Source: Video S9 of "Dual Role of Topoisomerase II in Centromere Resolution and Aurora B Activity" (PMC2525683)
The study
The authors remove TOPO II from cultured Drosophila S2 cells by RNAi, or block it with the inhibitor ICRF-187, and follow chromosomes, centromeres and spindle through mitosis by live and fixed-cell microscopy.

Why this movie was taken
It is the early-inhibition condition of the drug experiment. The cells were incubated with 50 µg/ml ICRF-187 for 1 h before recording; companion movies show untreated cells and cells given the drug later in mitosis. The cells stably express GFP-α-tubulin (microtubules) and CID-mCherry (centromeres). Left panel: merge, tubulin green and CID red. Middle: CID alone, black on a light background (the caption calls it CID-GFP, apparently a slip for CID-mCherry). Right: GFP-α-tubulin alone, also black on light. Confocal z-stacks of ten sections covering 10 µm were taken every 30 s. No clock or scale bar is visible in the two frames seen; whether each movie frame is one time point is not stated.

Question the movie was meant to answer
How do the centromeres and spindle microtubules behave over time in a cell exposed to the inhibitor beforehand?

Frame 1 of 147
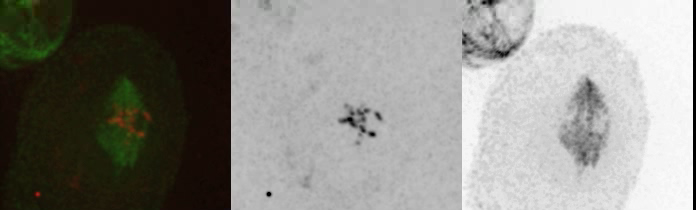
This is a Drosophila S2 cell in mitosis, with GFP-α-tubulin marking the microtubules and CID, the centromeric histone H3 variant, marking where kinetochores assemble. Chromosome arms are unlabelled. Normally, kinetochores of sister chromatids capture microtubules from opposite poles, tension draws each pair to the spindle equator, and cohesin cleavage then releases the sisters. TOPO II passes one DNA duplex through another, removing the catenations that also link sisters and helping to shape mitotic chromosomes. ICRF-187 is known to trap the enzyme as a closed clamp on DNA. An hour of pre-treatment therefore tests whether centromeres can still align, and whether sisters can part once anaphase is triggered.

The cell has already built a bipolar spindle, so the drug has not prevented bipolarity. Microtubules converge tightly at one pole and more loosely at the other, and thick bundles, probably kinetochore fibres, run toward the middle. The centromeres lie in the central spindle but are scattered along and across its axis, with no clean plate or two separating sets. This suits prometaphase or a poorly aligned metaphase; one frame cannot tell early congression from a drug-induced alignment defect. The neighbouring cell's peripheral microtubule array suggests interphase.

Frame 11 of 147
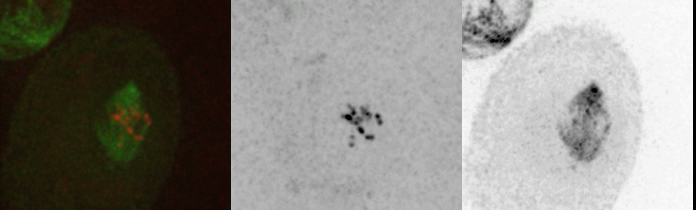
The cell stays in a pre-anaphase state. Its centromeres neither gather into a plate nor split into two poleward sets, and keep much the same scattered arrangement, with only small local shifts. Several CID spots sit as close pairs, probably sister centromeres still joined and under some tension from opposite poles. If each frame is one time point, this covers about 5 min, so the lack of net congression leans toward impaired alignment, though a slow prometaphase remains possible.

The spindle is still remodelling around them. Microtubules gather into a denser focus at the already tighter pole, while the opposite half becomes rounder and the whole spindle slightly shorter. Motor-driven minus-end focusing, probably by dynein and Ncd, could produce the compact pole, and weak or uneven pulling on kinetochores might contribute to the asymmetry. A tilt of the spindle in depth could also account for the modest shortening.

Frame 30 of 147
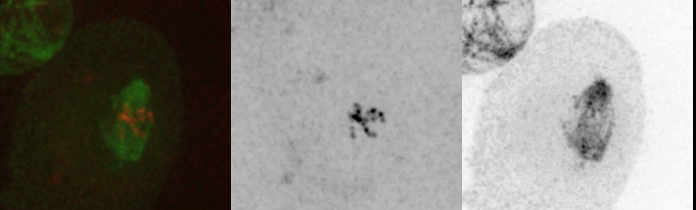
The cell is still before anaphase, but its spindle now looks more balanced. Microtubules become denser and better defined at the formerly loose pole, so the two halves look more alike, while the spindle's length and width change little. Ongoing minus-end focusing and bundling could explain this.

The CID spots draw slightly closer together, yet they largely keep their relative positions: an irregular, branched constellation rather than a plate or two poleward sets. If each frame is one time point, this interval lasts about 9.5 min, which strengthens the case for impaired alignment over simply slow congression. With an organised spindle around them, the centromeres' stable pattern suggests constrained or balanced movement. Persistent catenation or abnormal chromosome structure could be hindering individual positioning, but the unlabelled arms leave this a guess. Unsatisfied attachments could keep the spindle checkpoint on, though the movie does not report that signal.

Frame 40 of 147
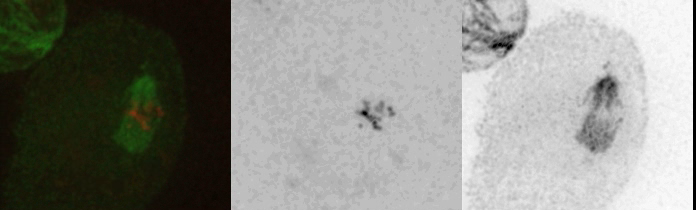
The cell remains before anaphase, but its spindle becomes slimmer, by roughly 15–20%, and more clearly divided into two half-spindles. From about midway through the interval, microtubules thin out in the central zone where the CID spots lie, while bundles from the compact pole reach toward them. Kinetochore fibres ending on chromosomes could produce this pattern, with the unlabelled chromatin perhaps excluding other microtubules. The gap is not evidence of anaphase, because the centromeres have not separated into two poleward sets.

The opposite half ends broad and blunt, so the greater symmetry suggested at frame 30 did not last. A tubulin speck sits just outside the blunt pole, and a second appears beyond the compact pole at frame 40. They may be loosely attached centrosomes, but no centrosome marker confirms this.

At that last step the spindle also jumps far more than in an ordinary step and CID dims abruptly. Recording was therefore probably interrupted between frames 39 and 40, so elapsed times from here are minimum values. The centromeres keep their irregular constellation across the gap, slightly more compact along the spindle axis, without forming an orderly plate.

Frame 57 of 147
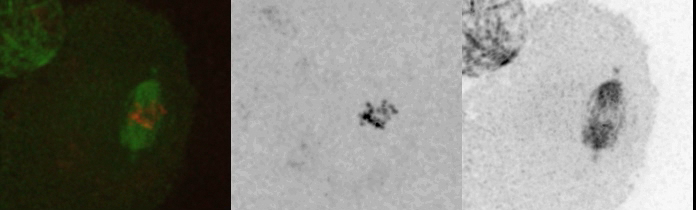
The cell holds a bipolar, pre-anaphase spindle without resolving its centromere arrangement. The CID spots still form an irregular, branched cluster spanning the middle, and shift only locally. If each frame is one time point, at least 28 min have now passed since the movie began, so a persistent alignment defect looks more likely than slow congression. Neighbouring centromeres largely keep their places, as if chromosomes were mechanically linked or pulled in balance; residual catenation is one possible cause, but unproven here.

The spindle slowly shortens by nearly a tenth, and the half-spindles again become more alike as the blunt half narrows. Weak outward pushing between the poles, or continued drawing-in of microtubule minus ends, could shorten it. Microtubules remain sparse in the central zone, so that division is stable rather than a passing fluctuation. The tubulin specks now persist beyond both poles, strengthening the case for loosely attached centrosomes, with pole focusing continuing beside them.

The mitotic cell's thin margin also spreads into the bare space beside its neighbour, whose interphase-like microtubule array keeps reorganising.

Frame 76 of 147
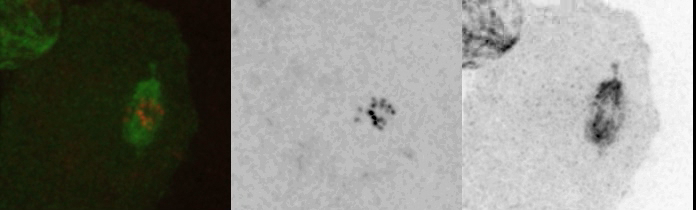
The cell remains held before anaphase, but its centromeres rearrange locally. Early in the interval, the compact CID cluster opens into a curved group of more distinct spots, with one or two lying apart toward one side of the spindle. This pattern then persists with little change, so the shift was brief rather than gradual congression. It forms neither a plate nor two poleward sets. Uneven pulling on chromosomes that are still linked or abnormally shaped could produce it, as could a slight turn in depth; the unlabelled arms cannot distinguish these.

The spindle keeps nearly constant length while microtubule bundles increasingly run along its sides, flanking a sparse centre that probably holds chromatin. The tubulin speck beyond one pole gains a thin link to the spindle, consistent with a loosely tethered centrosome; the opposite speck fades. If each frame is one time point, about 37.5 min have passed, further favouring prolonged misalignment, perhaps with the checkpoint still active.

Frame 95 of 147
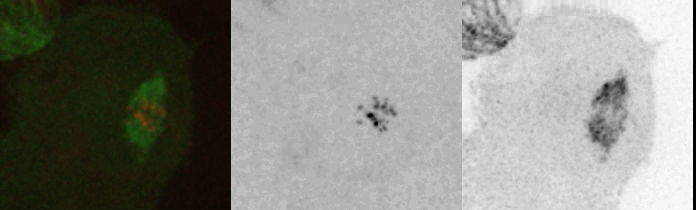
The cell is still in its pre-anaphase state, but its centromeres are mobile rather than locked in place. They curl into a ring-like group with two outliers at one flank, which opens around frame 89 into two irregular rows facing opposite poles. The rows stay a little under a fifth of the spindle length apart and neither moves poleward by frame 95, so this is not anaphase. The two flank spots lie one behind the other along the spindle axis at a similar spacing, as stretched sisters attached to opposite poles would. The rows may partly consist of such sisters, although CID alone cannot assign partners. Kinetochore pulling on flexible or still-entangled chromosomes could reshape the group in this way, as could its rotation in depth.

The spindle stays bipolar and nearly constant in length. Its side bundles first bow around a sparse centre, but microtubules later fill that centre more evenly, so the division into half-spindles is less stable than I suggested at frame 57. The speck beyond one pole loses its thin link, then is no longer distinct, perhaps because a centrosome rejoined the pole or left the imaged volume; the speck beyond the opposite pole is clear again.

The cell margin beside the neighbour retracts, reversing its earlier spreading. At one frame per time point, at least 47 min have passed without alignment or segregation.

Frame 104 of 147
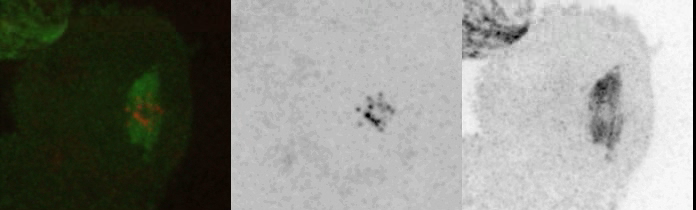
The cell still holds its chromosomes before anaphase, while its spindle slowly reshapes around them. The spindle swings slightly and its sides become more parallel, with one pole tapering and the other ending broad, but its length and width hardly change. The CID constellation does not clearly turn with it: an oblique row with spots scattered to one side keeps nearly the same form throughout. Microtubules may therefore slide and rebundle around chromosomes that are held in balance or linked together.

The microtubule-sparse centre returns, with bundles along its flanks, so the filling at frame 95 was temporary. Chromatin probably still occupies this space, with kinetochore fibres ending around it. A faint tubulin speck remains beyond the blunt pole, consistent with a loosely attached centrosome.

At one frame per time point, at least 51.5 min have passed. A bipolar spindle that keeps remodelling without ordering its centromeres points to the chromosomes, or their attachments, as the likelier obstacle.

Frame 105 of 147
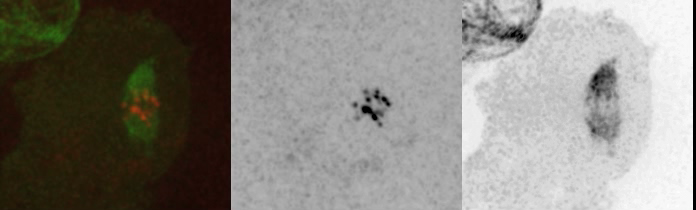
The cell remains before anaphase, and its centromeres keep the same constellation: an oblique row with spots scattered to one side, neither gathered into a plate nor parted toward the poles. CID is abruptly stronger and sharper, probably from refocusing or changed acquisition settings rather than new CID loading. The clearer view resolves several closely spaced pairs. One, out at the flank, lies nearly along the spindle axis, its spots about a fifth of the spindle length apart, as stretched sister centromeres attached to opposite poles would; another is oblique to the axis. These are probably sisters that have not separated, perhaps under uneven tension, although neighbouring chromosomes could also lie this close.

The spindle likewise keeps its dense pole, blunt opposite half and microtubule-sparse centre. The whole spindle jumps in position, and the neighbouring cell's rounded array changes about as much as over six ordinary frames, so recording probably paused here as it seems to have done before frame 40. Frame count therefore probably underestimates time. If so, the centromere pattern held through that gap, which supports a stable, balanced or mechanically linked arrangement.

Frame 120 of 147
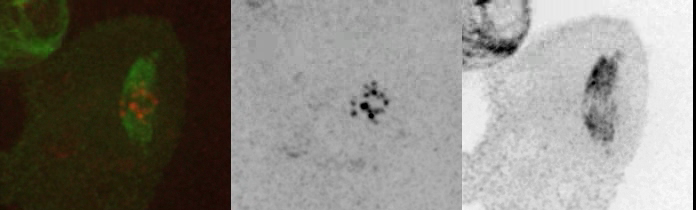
The cell is still held before anaphase, but its centromeres loosen from the oblique row into an open ring within about five frames, then largely keep that form. Two spots remain apart at one flank of the spindle, lying along its axis; their spacing shrinks by about a quarter, as sister centromeres relaxing under changing tension would do. Because the spindle axis lies roughly in the image plane, the ring is not a metaphase plate seen end-on: centromeres remain spread along the axis as well as across it. A similar ring came and went before frame 95, so the constellation is deformable rather than rigid. Kinetochore fibres probably shift centromeres around a common chromatin mass, whose arms may still be entangled, though rotation in depth could contribute.

The spindle lengthens gradually, by nearly a tenth, while its blunt half tapers somewhat and fine microtubules cross the sparse centre more visibly by the end. Slow sliding apart of the poles could explain this, though less tilt in depth could too. A tubulin speck now sits beside the dense pole, possibly a loosely attached centrosome. The cell's ruffled margin smooths and draws away from its neighbour, without any cleavage furrow.

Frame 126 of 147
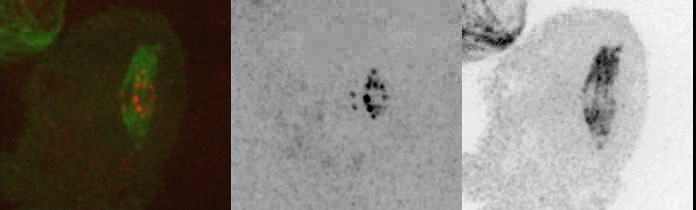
The cell is still held before anaphase, but its centromere ring stretches gradually along the spindle axis. The CID ring becomes a narrower oval, with its leading spot edging toward the dense pole. Other spots remain around the middle. The two flank spots, a probable sister pair, move slightly apart along the axis, but no farther than they already stood around frames 92–105, so separation is not yet shown. Kinetochore fibres pulling in opposite directions could stretch a shared, perhaps still entangled chromatin mass in this way, though a slight turn in depth could also narrow the ring. Either way, the centromeres change shape as a group without becoming better aligned.

The spindle keeps lengthening steadily, by about 7%, which returns it to roughly its length at the start of the movie, and its bundles become more distinct along the flanks and through the sparse centre by the end. Some of these are probably kinetochore fibres. The change is within the range seen earlier, so it is not by itself evidence of anaphase spindle elongation. A faint tubulin speck lies beyond the blunt pole, and no cleavage furrow forms.

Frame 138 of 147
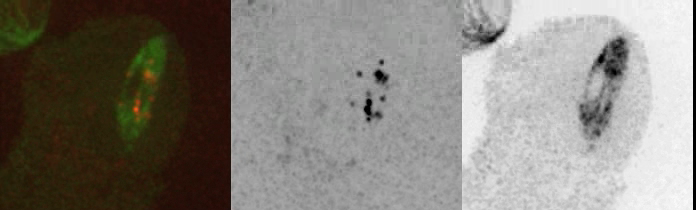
The cell is probably entering an abnormal anaphase, the first sustained change in its centromere arrangement. The CID ring opens along the spindle axis: its half facing the dense pole becomes a leading group, and its other half a trailing one, with the gap clearest at frame 138. The flank pair comes apart with them. Its spacing more than doubles, one spot travelling with the leading group while the other stays level with the trailing group, as sisters attached to opposite poles would after cohesin cleavage. Partners within the two main groups cannot be assigned. In a TOPO II-depleted companion cell (Video S6), the marked pairs moved together to one side, so some sisters here may not be parting at all. Persistent catenation could also be holding chromatids back, but the unlabelled arms would hide such links.

The spindle tilts and lengthens by about a fifth, beyond its earlier range, and its centre opens between two dense half-spindles joined by side bundles. Neither group comes closer to its pole, suggesting that pole separation, rather than kinetochore-fibre shortening, carries the centromeres apart. The slight lengthening by frame 126 may, in retrospect, have been its beginning. No cleavage furrow is visible.

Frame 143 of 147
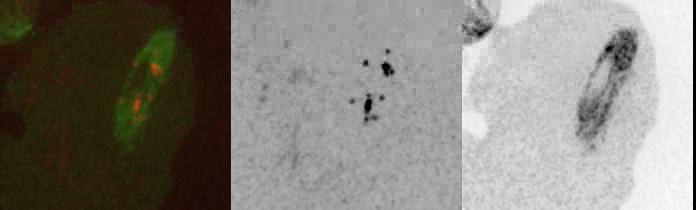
The cell now looks more convincingly to be in anaphase, because the gap between the two CID groups keeps widening instead of closing like the earlier rings. Separation is one-sided: the group near the dense pole moves outward with that pole, while the group in the opposite half stays almost in place. The flank pair splits the same way. One spot advances beside the leading group and its probable sister stays behind, so at least this pair seems to have disjoined, though partners in the main clusters remain unknown. No CID spots bridge the gap, but a few still trail at the inner edge of the stationary group. Chromosome arms could still be entangled across the gap, unseen.

The spindle lengthens by about another tenth as its side bundles and the finer interior microtubules draw out. The moving centromeres keep roughly the same distance from their pole, so pole separation, probably by sliding of overlapping microtubules, remains the main contributor rather than kinetochore-fibre shortening. Residual catenation could be resisting poleward movement, or kinetochore fibres may simply not be shortening. The cell margin indents beside the blunt half rather than at the midzone, so this is probably ruffling, not a cleavage furrow.

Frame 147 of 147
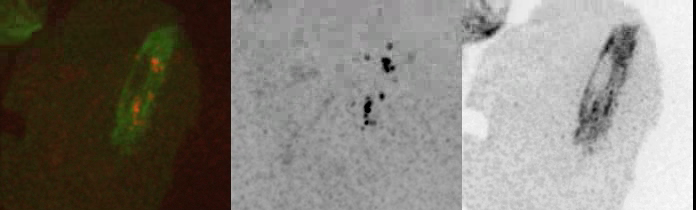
The cell continues its abnormal anaphase, and both centromere groups now move apart, though slowly. The CID group near the dense pole edges outward, and the main cluster in the opposite half, almost stationary until now, shifts slightly toward its own pole, mostly by frame 145. The separation is therefore less one-sided than at frame 143. The second group also strings out along the spindle axis, with spots on its poleward side leading and one flank spot left behind at the inner edge. Uneven pulling against chromosome arms still entangled across the gap could do this, but the arms are unlabelled. The probable sister pair at the other flank continues to part.

The spindle lengthens by a further 7–9%, its side bundles still spanning the sparse centre, and the blunt pole now moves outward too. Neither group gains on its pole; the trailing group even falls behind, so pole separation still accounts for the movement. No cleavage furrow appears.

The movie ends with segregation incomplete: this pre-treated cell kept a bipolar spindle, never formed an orderly plate, and entered anaphase late, at least 60 min in at one frame per time point. One cell cannot prove catenation is the cause, and attachment of sisters to the same pole is an alternative for the pairs that cannot be followed.

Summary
In this S2 cell, microtubules attach to chromosomes at the CID-marked centromeres. Normally, balanced pulling aligns the chromosomes; cohesin cleavage then lets the sisters part, provided TOPO II has untangled their DNA. With ICRF-187 added an hour beforehand, the cell keeps a bipolar spindle throughout, but its centromeres never form an orderly plate. At one frame per time point, they stay in an irregular cluster for about 60 min. This cluster shifts locally and curls into rings (from about frame 64, and again after frame 105) or two loose rows facing opposite poles (around frames 89–95, 44–47 min). Meanwhile the spindle narrows, shortens by about a fifth (frames 1–77), then lengthens again. From about frames 126–138 (62.5–68.5 min), the ring opens along the spindle axis and its two halves part as the spindle elongates, probably a late, abnormal anaphase. One pair of CID spots at the flank, probably sisters, separates with them. By frame 147 (73 min) the spindle is over 40% longer than at frame 126, stragglers remain and no cleavage furrow has formed. Probable recording pauses between frames 39 and 40 and between frames 104 and 105 make all later times minimum values.

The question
The movie answers the descriptive question largely, but the cause only partly. After prior inhibitor exposure, centromeres stay scattered in a persistent bipolar spindle (frames 1, 40 and 104), stretch along its axis (frame 126), then separate slowly and unevenly as it elongates (frames 138–147). The untreated companion cell (Video S7) differs clearly. Its metaphase centromeres spread only about half as far along the axis, relative to spindle length, and its anaphase groups reach about 70% of spindle length apart within roughly 5 min while halving their distance to the poles. Here the groups reach only about 40% of spindle length apart after 10.5 min, without approaching their poles. Alignment and segregation therefore look impaired although the spindle assembles and remodels. Some caution is needed, since loosely aligned kinetochores strung along the axis also occur in ordinary S2 metaphases (PMC6003134). True anaphase is probable rather than proven, because cohesin cleavage is not reported and most sister partners cannot be identified. In the TOPO II-depleted companion (Video S6), marked pairs move together to one side, so part of the separation here could be whole, undivided pairs going to one pole. One cell and unlabelled arms mean that residual catenation, altered chromosome structure and faulty attachment cannot be told apart.

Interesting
1. Centromeres separate because the poles move apart, with no approach to their poles (frames 126–147), whereas untreated centromeres do both. Entangled arms may resist kinetochore-fibre shortening while spindle elongation proceeds. Confidence: moderate, as tilt affects distances. Test: measure centromere–pole distances in 3D with labelled chromatin, then cut any bridging arms with a laser and look for recoil.

2. The two halves of the centromere ring become the two separating groups, and the flank pair spaced along the axis splits between them (frames 105–147). Some chromosomes may already have been bi-oriented and overstretched long before anaphase, while others may carry both sisters on one side. Confidence: low to moderate; rotation or coupling between chromosomes could mimic this. Test: track individual sister pairs in 3D with a histone marker and score which pole each partner reaches.

3. The long delay ends without a plate. The checkpoint might be satisfied despite misalignment, slowly bypassed, or sidestepped by sisters being pulled apart without anaphase. Loss of TOPO II by RNAi is reported not to raise the mitotic index of S2 cells (PMC4207652), so a long hold may be specific to the trapped enzyme, to imaging or to this cell. Confidence: low. Test: image Mad2 and cyclin B alongside CID, with a cohesin-cleavage reporter, and repeat after Mad2 depletion.

